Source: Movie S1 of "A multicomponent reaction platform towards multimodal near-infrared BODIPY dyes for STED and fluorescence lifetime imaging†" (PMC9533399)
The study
The authors make a library of near-infrared BODIPY dyes, pick one (NIRBD-62c), and test it in live cells as a probe for traffic between intracellular compartments and the plasma membrane, using super-resolution, ratiometric and fluorescence lifetime imaging.

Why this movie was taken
It accompanies the lifetime imaging of live mouse osteoblasts (MC3T3-E1), most likely without inhibitors, incubated with NIRBD-62c (100 nM in the matching figure). That set-up used a pulsed 635 nm laser, with lifetime measured in the 685 nm channel. Single panel; colour gives fluorescence lifetime (τ), from blue (3 ns) through green and yellow to red (6 ns), not different markers. Scale bar 8 µm. No clock is visible in the two frames seen and the interval is not stated; whether the series runs through time or depth is also not stated.

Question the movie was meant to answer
What lifetimes does the dye show in different parts of live cells, and do they differ between regions?

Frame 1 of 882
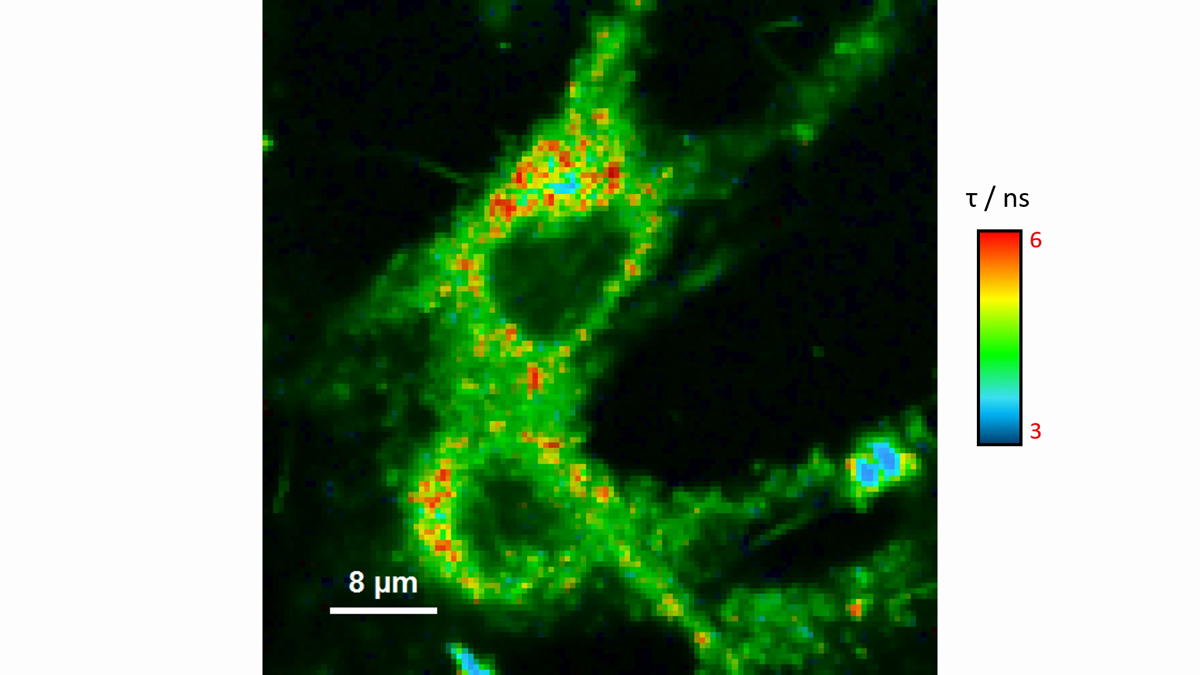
These are living mouse osteoblasts, matrix-secreting bone cells whose secretory and endocytic traffic constantly exchanges membrane between the plasma membrane, endosomes, the Golgi and lysosomes. NIRBD-62c is used to follow that traffic. Many BODIPY dyes partition into membranes, and their excited-state lifetime can shift with local polarity, viscosity, lipid packing or self-quenching. Lifetime can therefore report the dye's surroundings separately from how much dye is present, and the experiment asks whether compartments differ.

The cells have already taken up the dye. At least two cell bodies and their thin processes are stained, while the two rounded nuclei stay dim, as expected if the dye favours cytoplasmic membranes over nucleoplasm. Most cytoplasm has an intermediate lifetime, roughly 4–4.5 ns. Patches of about 5–6 ns crowd beside each nucleus, forming a cap over one and a crescent along the other, with scattered spots elsewhere. This placement fits juxtanuclear Golgi, late endosomes or lysosomes, but no organelle marker confirms it, and single-pixel extremes may be photon noise. By contrast, a compact body on a process to one side has a core near 3–3.5 ns, perhaps concentrated, self-quenched dye in a vesicle cluster or debris. One frame cannot show movement.

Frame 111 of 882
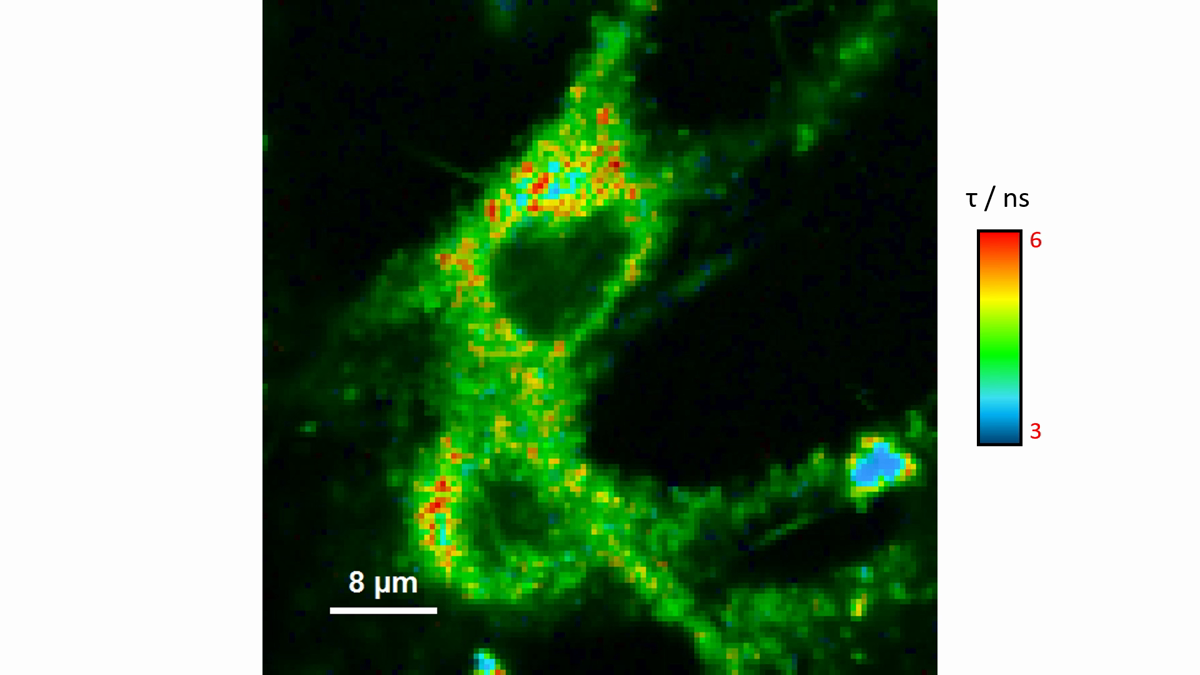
The osteoblasts keep most compartments in place while small, dye-carrying structures move in and around their thin edges. The upper nucleus and the main processes hold their shape, and the lower nucleus's dim area shrinks by only about a seventh, which favours a time series with slow cell or focal change over a focus sweep. The long-lifetime zones stay beside each nucleus, although the 5–6 ns spots inside them differ in every new scan. The image is renewed only about once in 15 frames, so I cannot separate vesicle movement from photon noise, but the persistence of the zones suggests a stable difference in the dye's surroundings.

One addition to the first note: the cap over the upper nucleus holds a small centre near 3.5 ns that recurs throughout, so it is unlikely to be noise alone. It probably marks a second membrane environment or locally crowded dye.

In the thin peripheral cytoplasm beside the cells, small puncta of about 4–4.5 ns behave in two ways. One keeps its place throughout, as a tethered endosome or an adhesion-linked membrane patch might. Others appear at a new position in each scan and are probably mobile vesicles or particles just outside the cell, but I cannot follow any one of them. The short-lifetime body on the process stays put, as a docked cluster or adherent debris would.

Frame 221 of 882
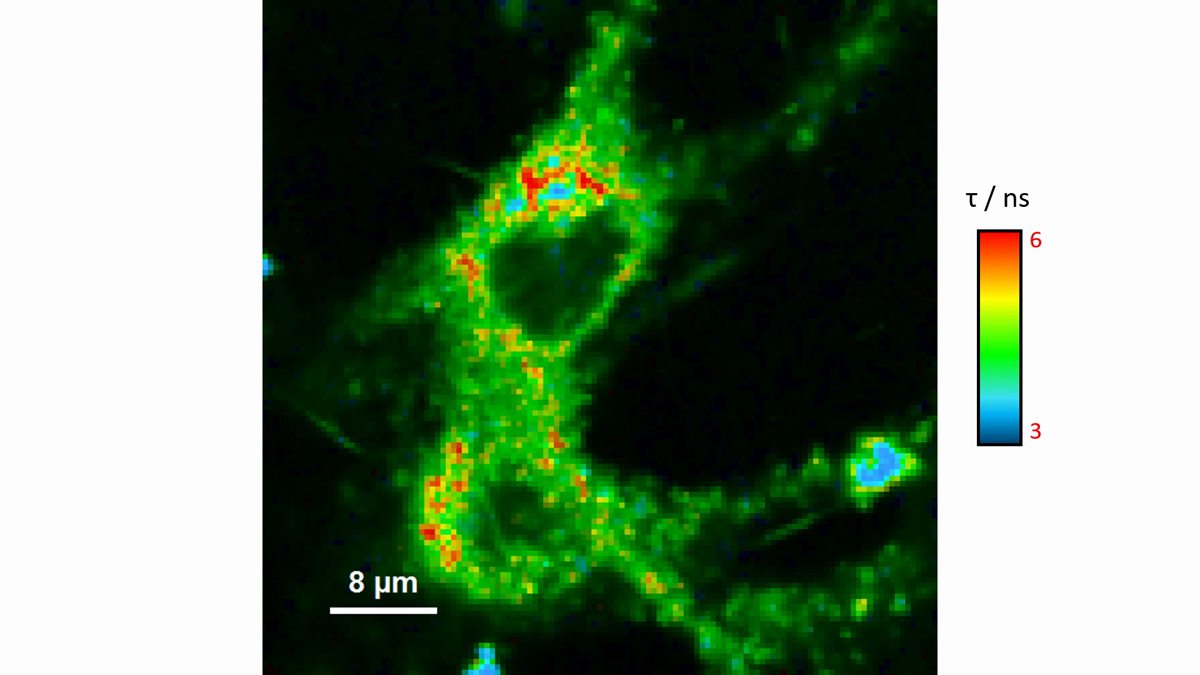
The osteoblasts keep the same lifetime map, but stained cytoplasm is slowly encroaching on the lower nucleus and membrane structures in the thin edges keep changing. Long-lifetime signal still concentrates beside both nuclei, and the roughly 3.5 ns centre persists in the upper cap. The 5–6 ns pixels look more clumped around that centre now, but they regroup just as much from scan to scan, so I would not read this as compartment growth or a lasting lifetime shift.

The lower nucleus's dim area is now about a fifth smaller than at the start, while the upper nucleus is unchanged. Granular cytoplasm coming into view above or below the lower nucleus would explain this better than dye entering the nucleoplasm. A fine stained line also persists across the lower nucleus, probably a fold of nuclear envelope or of membrane just above or below it.

In the dim periphery beside the lower cell, a thin strand about 6 µm long with a lifetime near 4 ns now lies. Shorter streaks came and went nearby earlier. A tubular endosome, a mobile mitochondrion or a surface protrusion could each look like this, and I cannot tell whether the streaks are one structure. A short-lifetime spot has newly appeared at the field's edge, with its origin out of view.

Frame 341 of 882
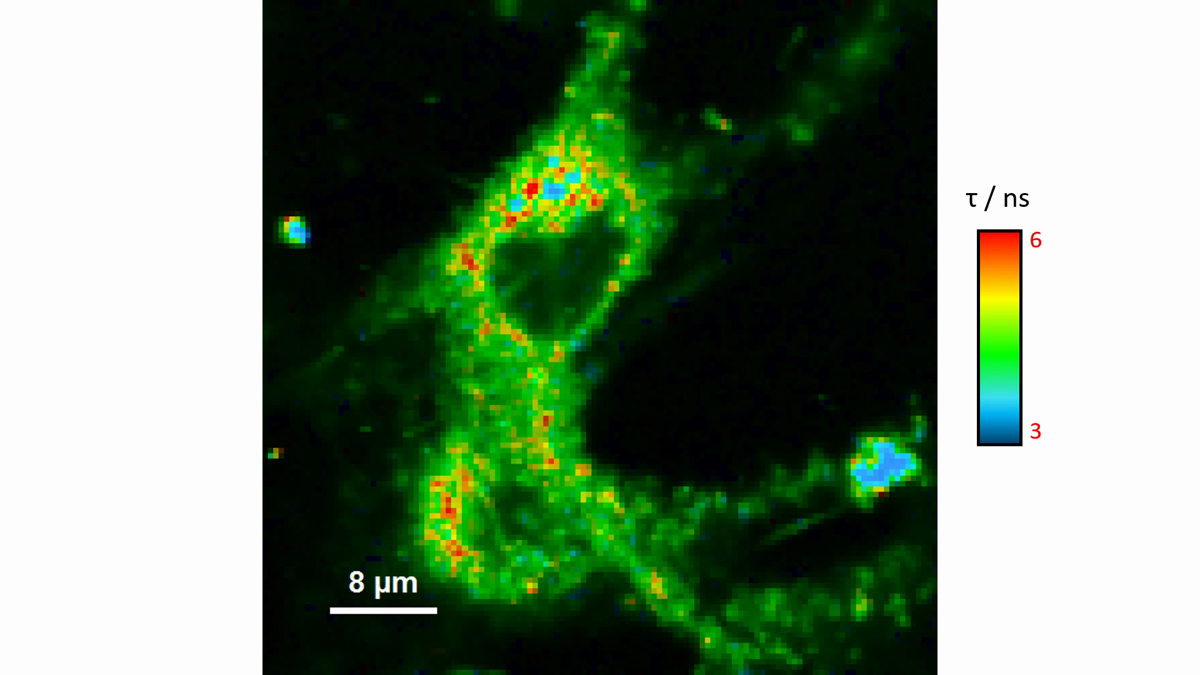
Dye-carrying bodies move outside or at the outermost edges of the osteoblasts, while inside the cells stained cytoplasm spreads further across the lower nucleus. Beside the upper cell, a roughly 1–2 µm body shifts irregularly, dims and brightens again, and reads 3.5 ns at some moments and above 4.5 ns at others. If it is one body, it is probably tumbling through focus, but several passing particles would look similar. The short-lifetime body at the lower field edge swells, shows a thin tail, and is gone by now. Loose dye-loaded debris or shed membrane fits these changes better than transport inside a cell, and makes adherent debris more plausible for the still-stationary body on the process.

The strand in the thin edge beside the lower cell fades, and another appears nearby, first lying across the gap and later tilted toward the upper cell. Such changes suggest flexible surface protrusions, perhaps filopodia, though mobile tubules remain possible.

The lower nucleus's dim area has nearly halved since the start, and its cover is granular like the cytoplasm, so the imaged plane is probably leaving that nucleus or the cell is thickening over it. A faint line begins to show across the upper nucleus. The juxtanuclear zones and the cap's 3.5 ns centre persist, so the cap's lifetime contrast is stable as individual pixels fluctuate.

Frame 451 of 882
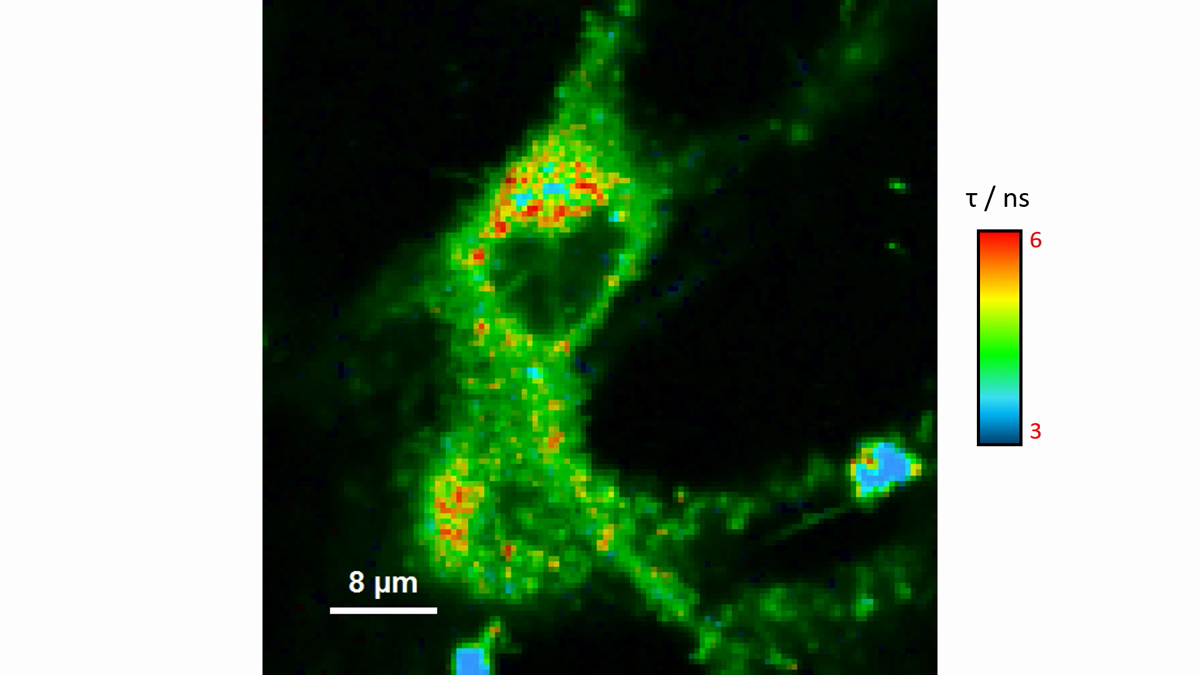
The osteoblasts keep their lifetime contrasts, while cytoplasm goes on covering the lower nucleus and dye-loaded material comes and goes around the cells. The lower nucleus now carries about 70% of the signal of nearby cytoplasm, against about 40% at the start, and the line across the upper nucleus has become clear. A slow change in focal plane or cell shape would reveal both.

Below the lower cell, a short-lifetime body (about 3–3.5 ns) re-enters from the field edge and ends as a compact head with a thinner, longer-lifetime tail. So the body I called gone had probably just moved out of view, if this is the same one. Its return to nearly the same place in a similar head-and-tail shape suggests a flexible body tethered outside the field. Small particles also appear briefly beside the upper cell's thin edge and in the unstained space between processes. Loose, dye-laden debris or shed vesicles explain these better than transport inside a cell, though I cannot match particles between appearances.

In the cytoplasm just below the upper nucleus, a roughly 3.5 ns spot recurs at nearly the same place. A nearly stationary lysosome or late endosome would fit, but it is only a pixel or two wide, so noise remains possible.

The tilted strand in the thin edge beside the lower cell is absent from the following scans, so it was brief. By contrast, a straight fibre beside the lower process that bears the short-lifetime body has kept its place from the start, as an anchored retraction fibre would.

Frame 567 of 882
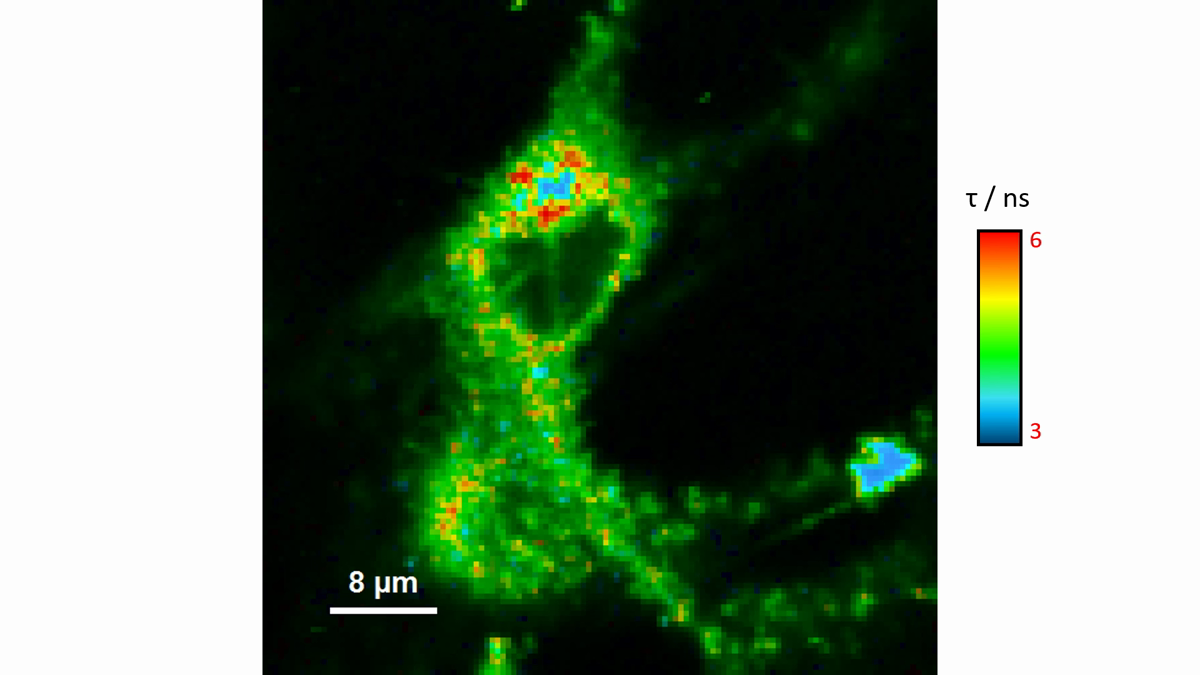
The osteoblasts hold at least one small compartment in place in the cytoplasm below the upper nucleus, while the lower cell's long-lifetime crescent slowly weakens. The roughly 3.5 ns spot recurs at the same site in nearly every scan, so the noise explanation I left open is now unlikely. A tethered or slowly moving late endosome or lysosome holding crowded dye is my best guess, without a marker to confirm it. The cap's 3.5 ns centre looks broader now but has fluctuated similarly, so it does not show remodelling.

The crescent's 5–6 ns pixels are now about two-fifths fewer than in the opening interval, and fell steadily rather than flickering, while the upper cap lost only about a tenth. Over the same time the lower nucleus has become hard to distinguish from cytoplasm. The imaged plane is probably leaving the crescent's compartment, although the dye's surroundings there may have changed.

Outside the cells, the short-lifetime body at the lower edge persists for most of the interval, then gives way to material near 4–5 ns. Probably a different part of a mobile aggregate entered view, rather than the dye's environment changing. Isolated particles still flash through the cell-free space, and a short streak appears once where the earlier strand lay.

Fine lines cross the upper nucleus and have sharpened steadily, probably nuclear-envelope folds or folds of membrane lying over it.

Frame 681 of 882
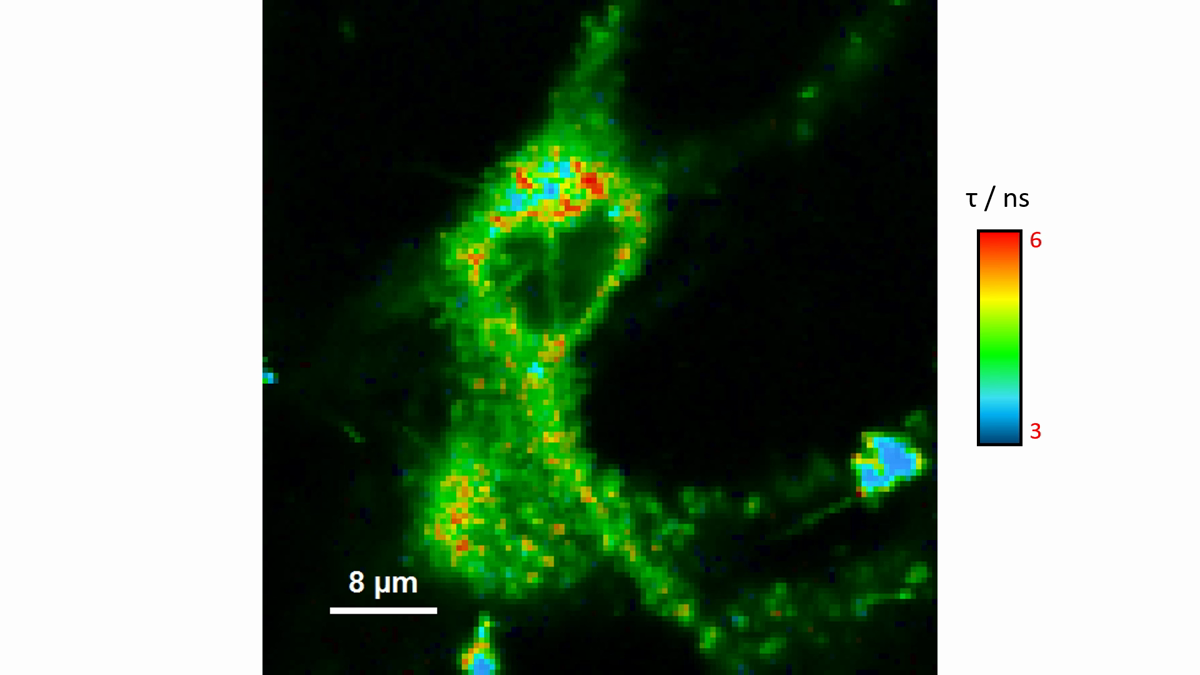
The osteoblasts change mainly in the upper cell's juxtanuclear cap, where short-lifetime material gains ground as 5–6 ns pixels become fewer. That material shrinks and enlarges from scan to scan and now lies as several roughly 3.5 ns patches among 5–6 ns pixels. The "centre" I described may therefore be a cluster of small bodies, perhaps late endosomes or lysosomes jostling among Golgi membranes, although photon noise also reshapes it. The single spot below that nucleus stays put, as a tethered organelle would. The lower cell's crescent keeps weakening, to about half its opening number of 5–6 ns pixels, and the lower nucleus is now largely covered by granular cytoplasm.

Outside the cells, the body at the lower edge quickly regains its short lifetime, then changes size and outline and briefly loses it again. It now has a 3–3.5 ns core beside material near 5 ns, which supports one mobile aggregate containing different dye environments. Small particles appear briefly on both sides of the cells, while the body on the process stays attached.

A thin spike on the upper cell's edge beside the cap, present since the first frame as a straight process several micrometres long and later reduced to a faint stub, shows a longer, slightly curved outline again. It is probably a filopodium or retraction fibre moving partly in and out of focus.

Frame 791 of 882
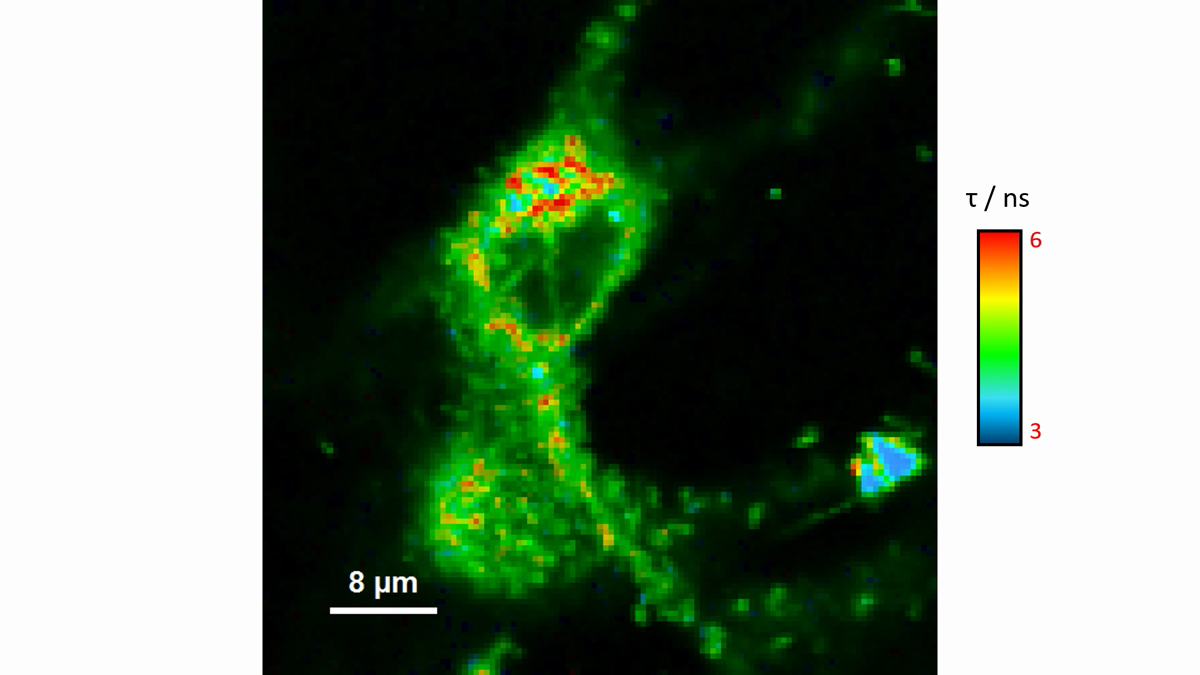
The osteoblasts keep the upper cell's lifetime pattern, and a second small compartment there now looks fixed in place. A roughly 3.5 ns spot recurs at the upper nucleus's margin, just below one end of the cap, while the spot below that nucleus also persists. Both are probably late endosomes or lysosomes that are tethered or barely moving. In the cap, the 5–6 ns pixels recover and the short-lifetime patches become about half as many as at the start of the interval. This lasts over the closing scans, so the earlier gain in short-lifetime material was reversible, whether bodies moved within the cap or the imaged plane shifted. In the lower cell, the crescent is thin and the nucleus is almost indistinguishable from cytoplasm.

The thin cell edges continue to fade. The spike beside the cap shortens to a stub and is no longer visible. A fine fibre by the short-lifetime body on the process does persist, as a retraction fibre might.

Outside the cells, the aggregate at the lower edge loses its 3–3.5 ns core late in the interval, leaving material near 4–4.5 ns. This repeats the earlier switch and again fits tumbling or drift better than a changed dye environment.

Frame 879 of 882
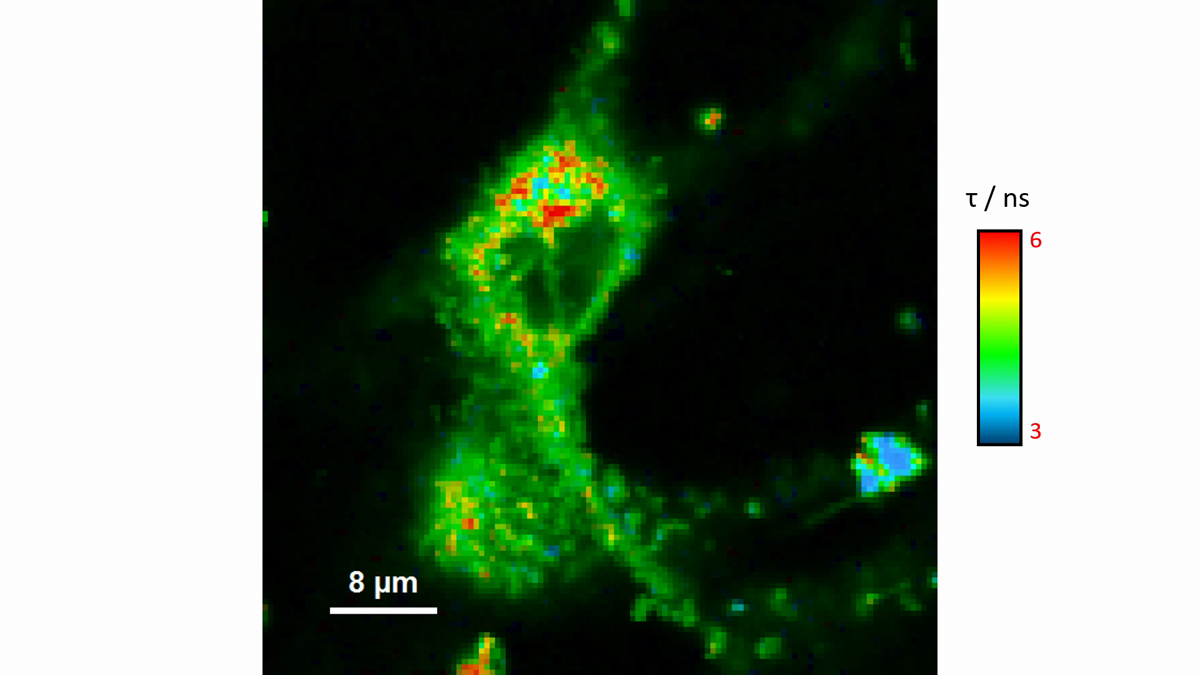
The osteoblasts end the movie with the upper cell's lifetime pattern largely intact but the lower cell's much altered. The upper cap still mixes 5–6 ns pixels with small sites near 3.5 ns, and most cytoplasm remains near 4–4.5 ns, so the dye occupies distinct, lasting environments, although lifetime alone cannot name the organelles. The lower crescent keeps only about a third of its opening number of 5–6 ns pixels, and the lower nucleus now matches the surrounding cytoplasm in brightness. Since the thin edges have faded far more than the thick cell bodies, bleaching alone cannot explain this; the imaged plane has probably moved higher in the cells, or the cells have rounded up.

The spot below the upper nucleus still holds its place, as a tethered endosome or lysosome might. The nuclear-margin spot recurs for most of the interval but is missing or weak in the current scan, where a similar spot lies 3–4 µm further along the margin. It may have moved, or this may be another vesicle or noise.

Outside the cells, a 1–2 µm body beside the upper cell's process reads 3–3.5 ns, then 5–6 ns about 2 µm away. A tumbling, mixed particle or successive particles would fit. The aggregate at the lower edge now also reaches 5–6 ns, so extracellular material spans much of the cells' lifetime range, and a long lifetime alone does not identify a Golgi-like compartment.

